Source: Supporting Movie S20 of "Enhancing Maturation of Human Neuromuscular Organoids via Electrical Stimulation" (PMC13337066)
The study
The authors grow neuromuscular organoids (NMOs), containing spinal cord neurons and skeletal muscle, from human induced pluripotent stem cells, train some with repeated electrical pulses, and compare them with organoids that were never paced.

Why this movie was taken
It is the non-paced control, labelled day 60, in a glutamate calcium assay. The intact organoid was attached to a Matrigel-coated plate for four days and loaded with Fluo-8 AM, a calcium indicator that brightens when calcium rises (shown in grey). Recordings targeted neurons in the outer region; neurons and muscle cells were told apart only by shape. The stem cell line is not stated for this movie; the main line also carries GFP-tagged titin in muscle. Single panel, spinning disc confocal. Per the methods, baseline was recorded for 1 min at 1 frame/s, then 25 µM glutamate was added and recorded for 1.5 min at 10 frames/s. A black card reads "Glutamate (25 uM)". No clock is visible in the frames supplied; playback speed is unknown. Scale bar 50 µm.

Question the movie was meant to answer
What does the calcium signal do in individual cells at baseline and after glutamate, and how do cells compare in timing?

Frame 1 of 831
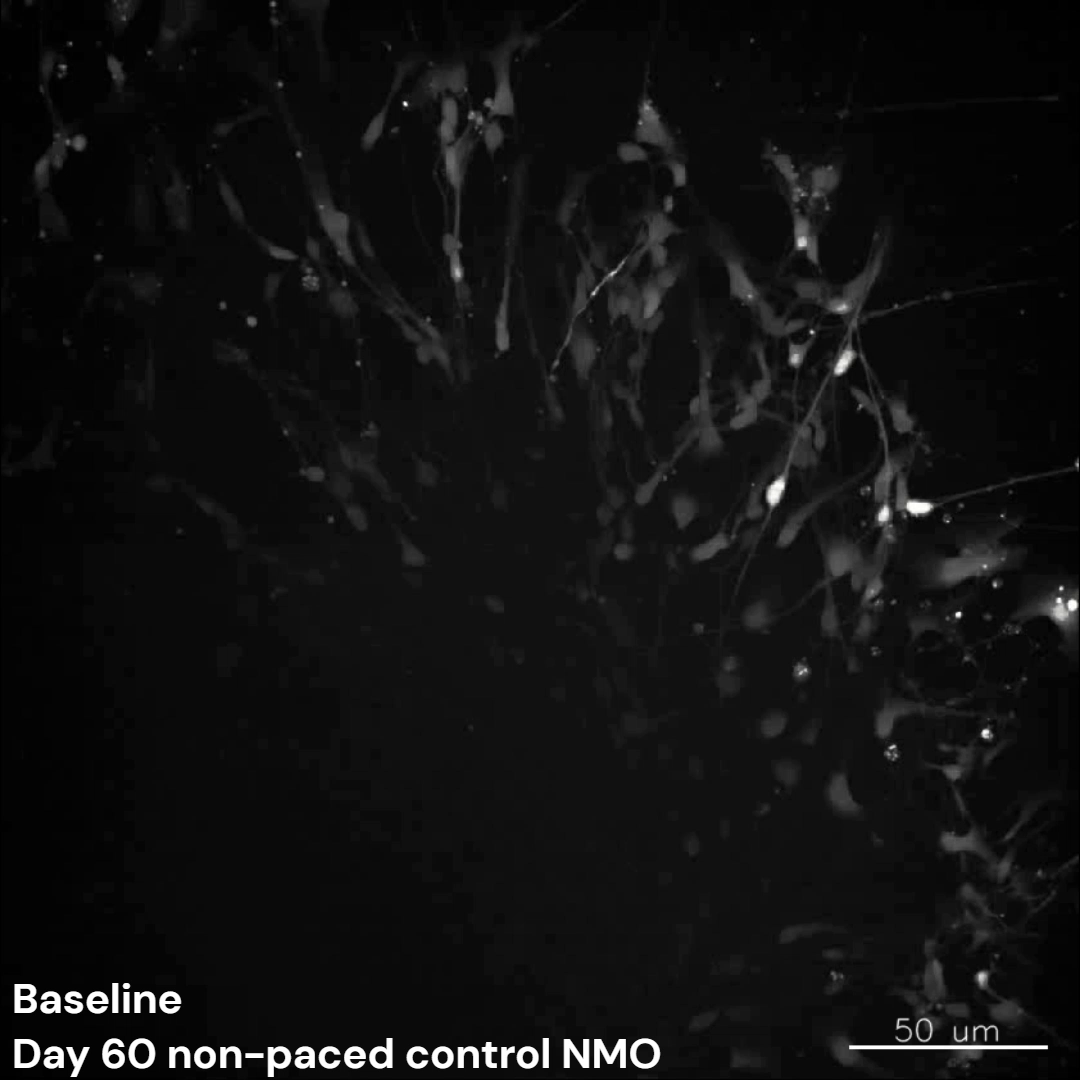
This is the outer rim of a neuromuscular organoid, where cells and neurites have spread onto Matrigel. Slender cell bodies, mostly under about 15 µm long, extend thin, often bipolar processes that fan away from the dim area, probably the organoid's thick body lying out of focus. By shape many look like neurons, though progenitors or glia could look similar. No striated fibre is evident, so I cannot identify muscle here.

Neurons hold resting cytosolic calcium near 100 nM using pumps and exchangers. Glutamate normally opens AMPA, kainate and NMDA receptors; the resulting depolarization also opens voltage-gated calcium channels, while metabotropic receptors can release stored calcium. Human muscle is driven by acetylcholine, so glutamate should reach it mainly through motor neurons. Adding 25 µM glutamate therefore tests which cells carry working receptors and whether they respond together, here without prior pacing.

At baseline most cells are dim, consistent with low calcium, but a few somata and one neurite segment are far brighter than their neighbours. These cells may be spontaneously active, or may have chronically raised calcium or heavier dye loading, since Fluo-8 is not ratiometric. One frame cannot separate these; a transient would rise and decay. The round, granular bright bodies are probably dying cells or fragments.

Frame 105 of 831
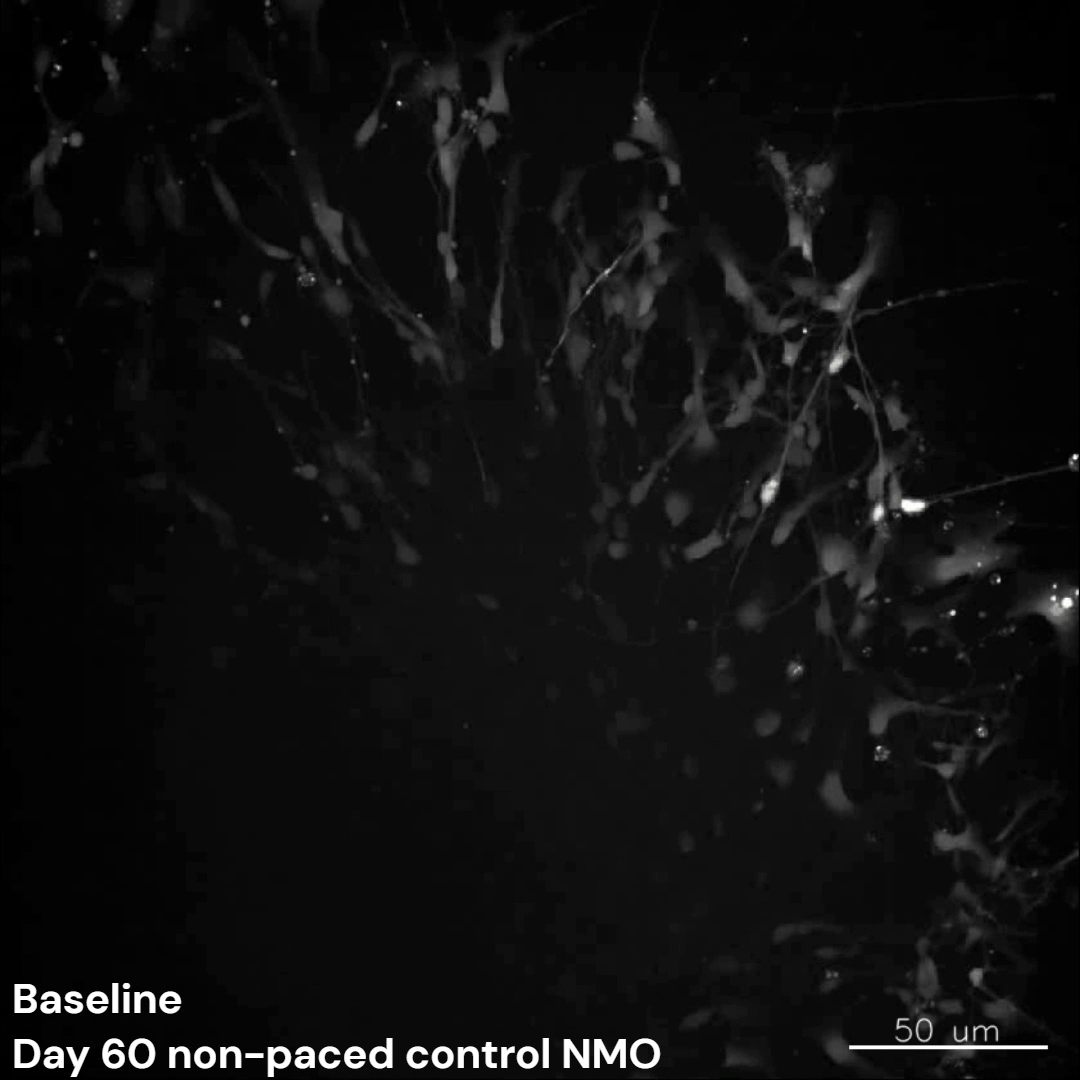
Several neuron-like cells fire spontaneous calcium transients before glutamate, each mostly on its own. The rounded soma at the lower edge of the right-hand cluster fires four times in the first half of the interval: each rise roughly doubles its signal at the inner side and is gone within a few frames, while touching somata hold steady. A larger oval soma on the inner side of the left bundle brightens once and fades more slowly, and an elongated cell at the lower rim does so later. The broad, blurred cell and the small upright soma beside the brightest cell each rise twice, and a small soma at the cluster's top flashes near the end. Brief, repeated, local rises like these fit bursts of firing opening voltage-gated calcium channels, or store release, although neuronal identity is unproven.

Most other somata stay flat. A few small cells that began bright fade toward their neighbours' level, probably as pumps and exchangers clear calcium. The brightest somata and the bright neurite segment dim only modestly, favouring sustained calcium or heavy dye loading over repeated firing.

Some transients fall close together, but too few cells take part to establish coordination, and no travelling wave appears.

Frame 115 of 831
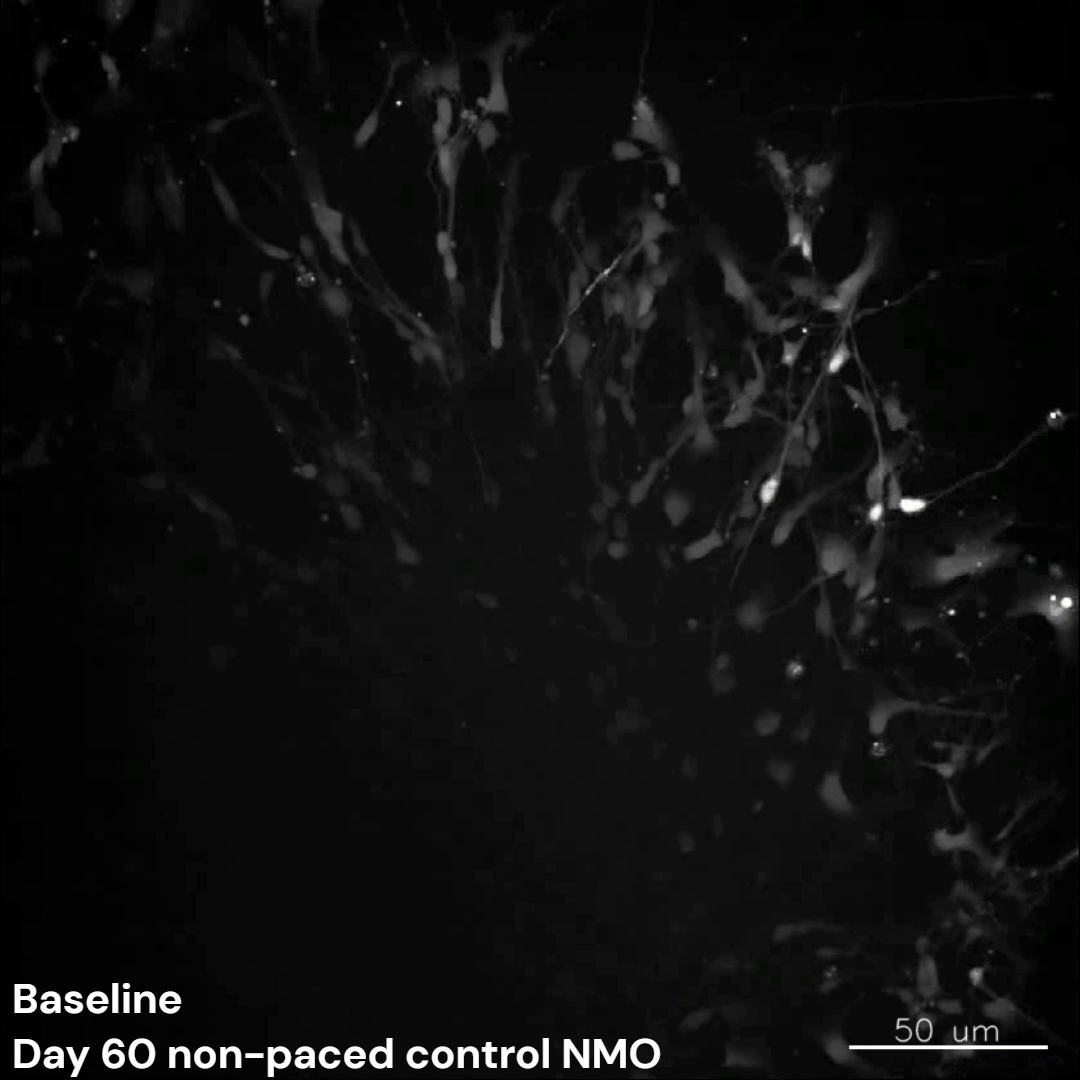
Most neurons' resting calcium stays almost unchanged here; what moves is the loosely attached part of the culture. Late in the interval, the long process of the very bright neuron-like cell at the right-hand cluster swings abruptly by roughly 10 µm and becomes bent, while its soma stays in place. Its visible length barely changes, and growth cones in other cultures usually advance only about a micrometre or less per minute, so this is passive displacement rather than growth. The unattached neurite above it also bends, and several granular bodies shift or vanish, whereas the anchored somata hold position. Fluid flow, perhaps from handling just before glutamate is added, is the likeliest cause, though the label still reads baseline.

Flow could excite cells through mechanosensitive channels, but the displaced cell shows no clear calcium rise. The small soma at the top of the right-hand cluster, which flashed just before, brightens again by about a quarter without moving, and a spot in the cell beside it brightens too. Both begin before the process swings, so they are probably spontaneous calcium rises rather than responses to flow or glutamate.

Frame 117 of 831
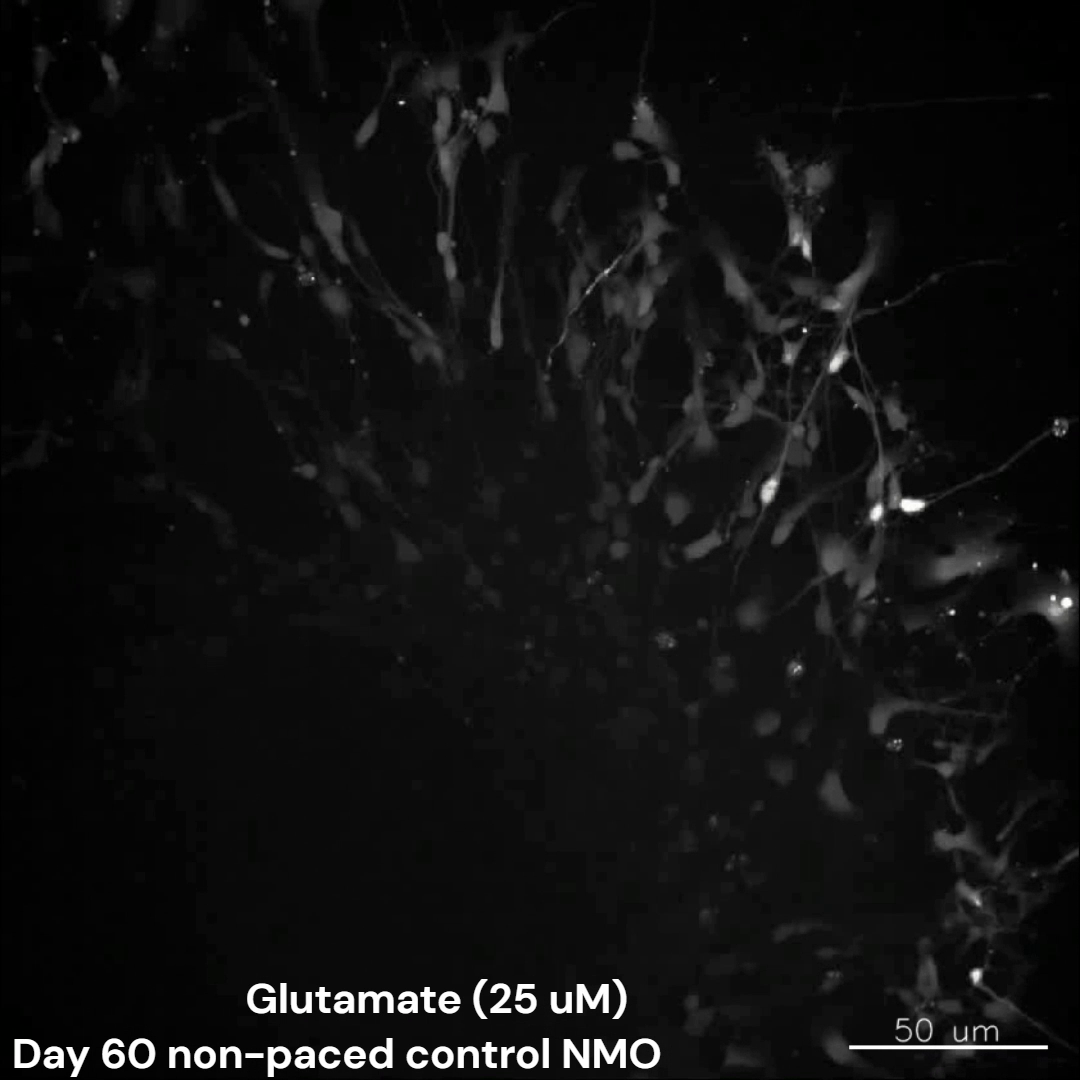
Most neurons do not yet show a calcium response as the label switches to 25 µM glutamate, but two neuron-like cells in the lower-right group are probably already responding. In the first frame under the label, an elongated soma there is about twice as bright as before and a small rounded soma below it about one and a half times, while the outlines of neighbouring somata barely change. For the rounded soma this exceeds its own baseline flicker. Elsewhere the outer somata keep nearly the same brightness, and the few very bright cells in the right-hand cluster stay bright, so no shared rise has begun.

Glutamate-gated channels open within milliseconds of binding, and calcium usually follows within a second. The drug must mix through the medium, so the early cells may have met it first or may carry more receptors. The delay between addition and this recording is unknown, so their true latency cannot be read here.

Granular bodies appear or shift along the inner rim, and the tip of the displaced neurite moves slightly while its soma stays anchored. This fits fluid disturbance during addition, and a small refocus there could add to the early brightening.

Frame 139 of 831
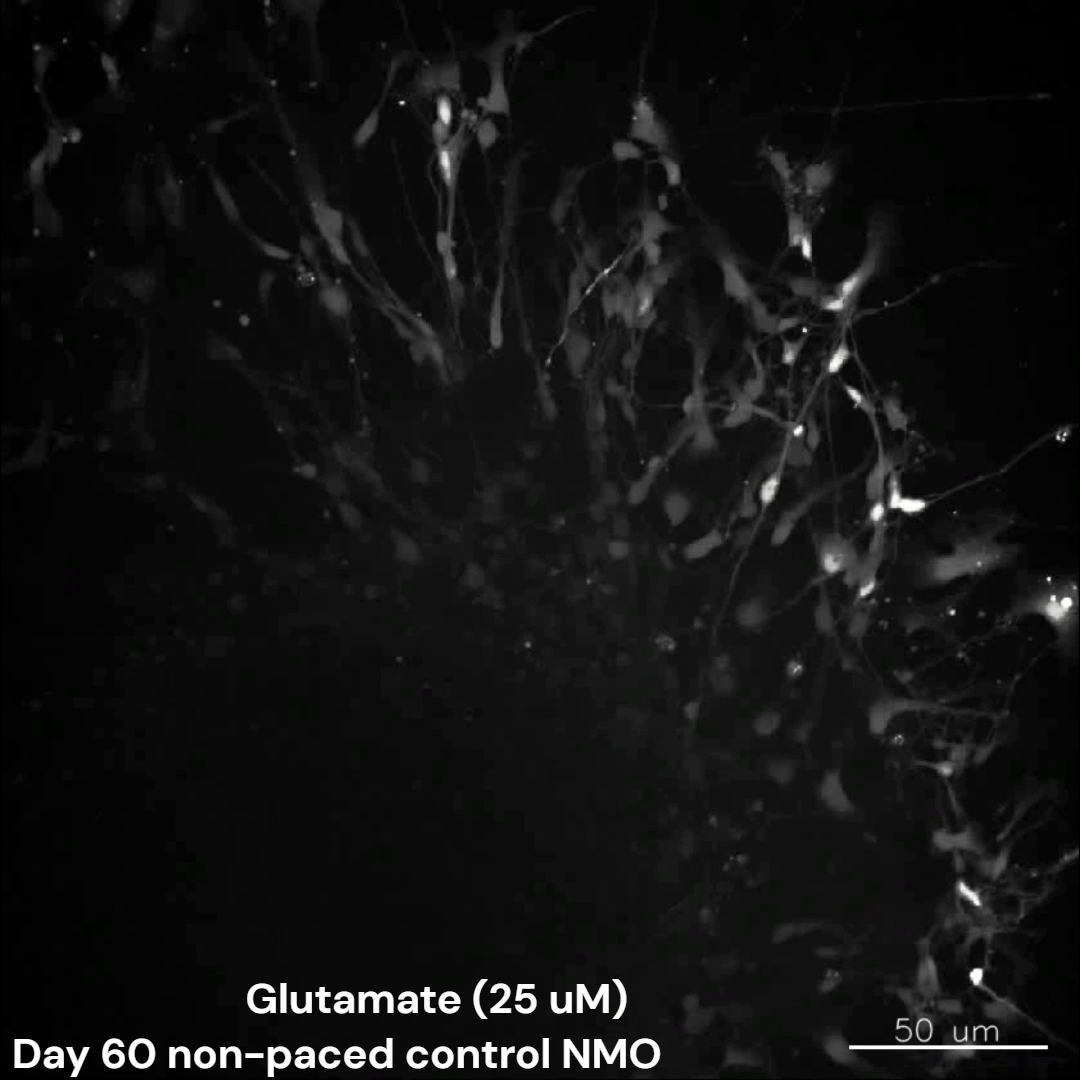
A larger subset of neuron-like cells now raises its calcium, making the response to glutamate clear. Somata in the right-hand cluster, including a small upright one beside the very bright displaced cell, and the elongated cell near the lower right brighten early. Two stacked somata in the upper bundle left of centre, and the rounded cell at the cluster's lower edge, become bright later. Most are still bright at the end of the interval, so calcium entry or release is outpacing clearance. Many neighbours barely change yet.

Glutamate receptor opening, amplified by voltage-gated calcium channels, probably drives this. The stagger could reflect uneven drug arrival, differing receptor levels or excitation passed between neurons; it follows no clear wavefront. If these are successive 10 frame/s recordings, the spread is about two seconds. Slight refocusing reveals fine processes along the inner rim but cannot easily explain such selective brightening of somata that keep their outlines.

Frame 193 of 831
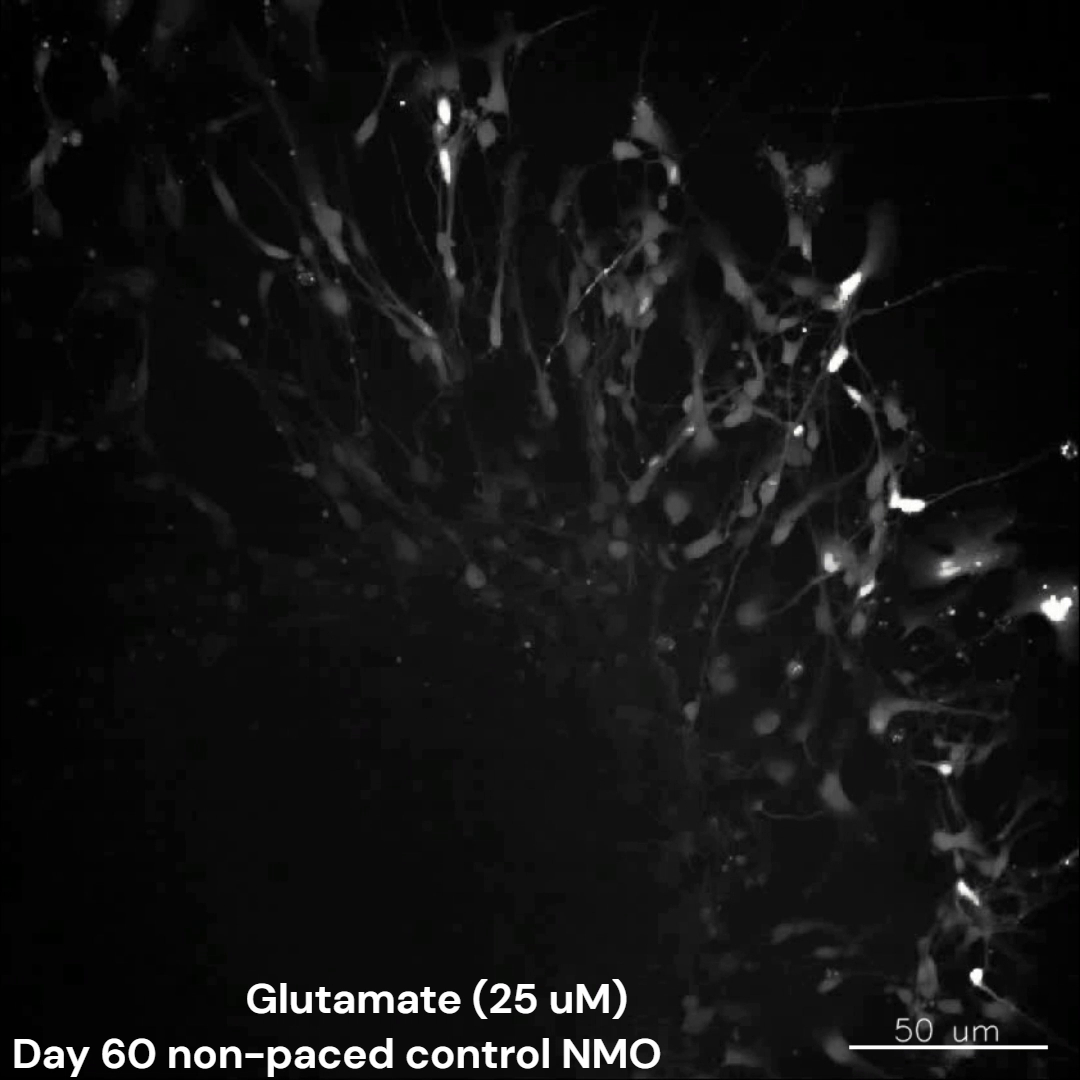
The glutamate response broadens while individual neuron-like cells diverge: many more outer somata gain a modest calcium signal, some hold a large one, and a few fall. The typical outer soma is now about a fifth brighter than before glutamate, so the effect reaches well beyond the brightest responders, though unevenly.

The small upright soma beside the very bright displaced cell stays high, and the two stacked somata in the upper bundle brighten further, perhaps through continuing AMPA-receptor, NMDA-receptor or voltage-gated calcium entry. The soma at the cluster's top, an early riser, dims, so its rise was brief. A round soma just below the displaced cell and an elongated soma on the cluster's inner side also fade steadily, over roughly 3 to 4 seconds if frames are successive at 10 frames/s. Those two had been bright since baseline, so they are losing long-raised calcium signal rather than ending a glutamate transient. Bleaching should not be this selective; inactivated channels, stronger extrusion or dye leak could each contribute.

In the broad, blurred cell near the right edge, bright streaks emerge midway and persist. The same part of this cell brightened at baseline, so a delayed calcium rise is likelier than an overlying process coming into focus. No common rhythm links the cells.

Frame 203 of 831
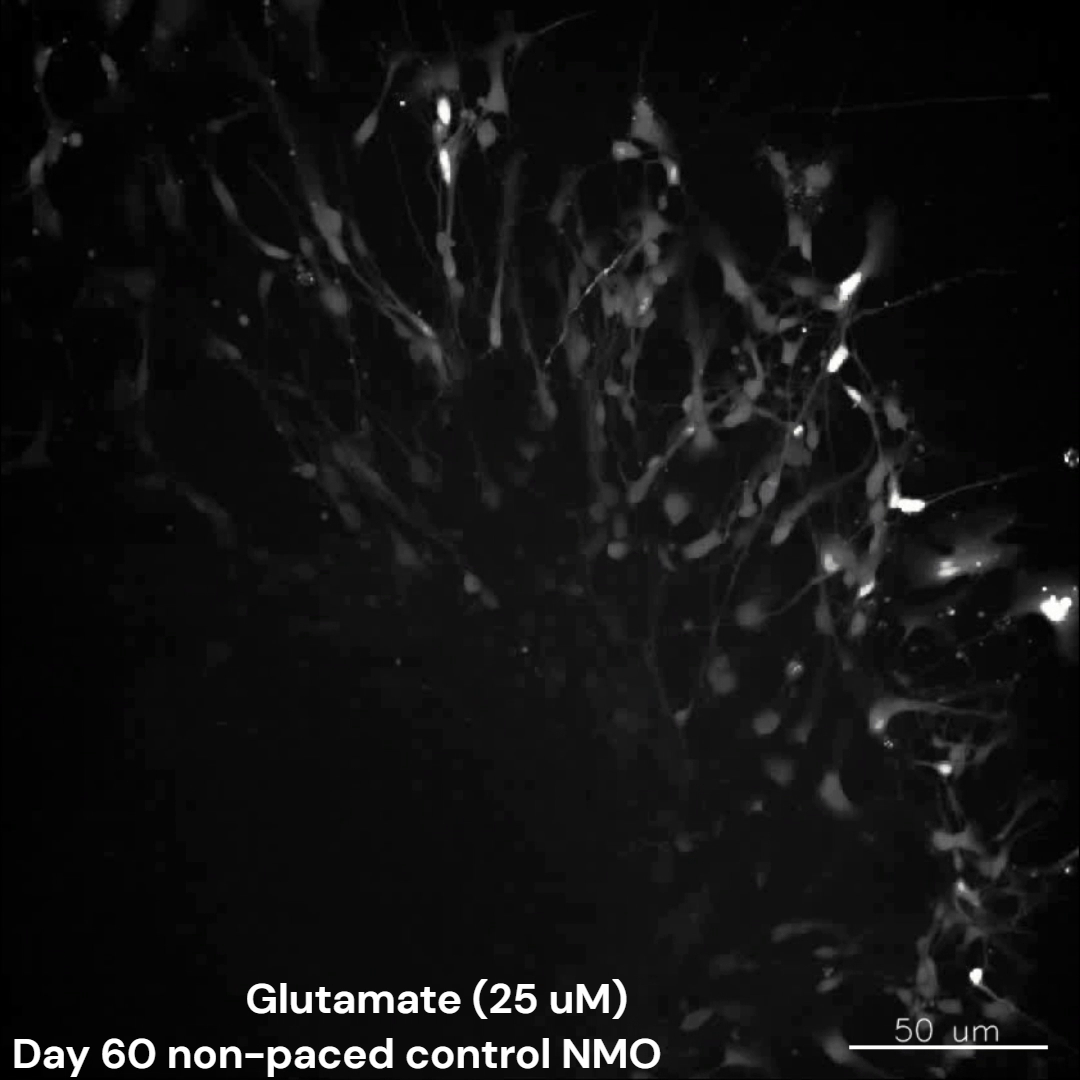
The responding neurons mostly hold their calcium state over this short interval, about one second if frames are successive at 10 frames/s. The two stacked somata in the upper bundle stay bright, so entry or release still roughly balances clearance there. The streaked cell near the right edge is also steady. One late responder does appear: a spot in the soma of an arched cell below the broad cell brightens by about a fifth while the rest of the cell keeps its outline, a local calcium rise just starting.

The clearest fall is in an elongated bright soma in the lower-right group, which loses nearly half its signal, with its upper end staying bright longest, while the small bright soma below it persists. Pumps and exchangers are probably clearing its calcium. However, fine processes beside it sharpen at the same time, so a focus change may contribute.

The inner rim has shifted in depth: a thin curved process and granular bodies fade, mostly early, while another neurite appears nearby. Somata barely move sideways, so this is not retraction or calcium loss. Settling or flow is likelier than a muscle twitch, since the rim does not spring back.

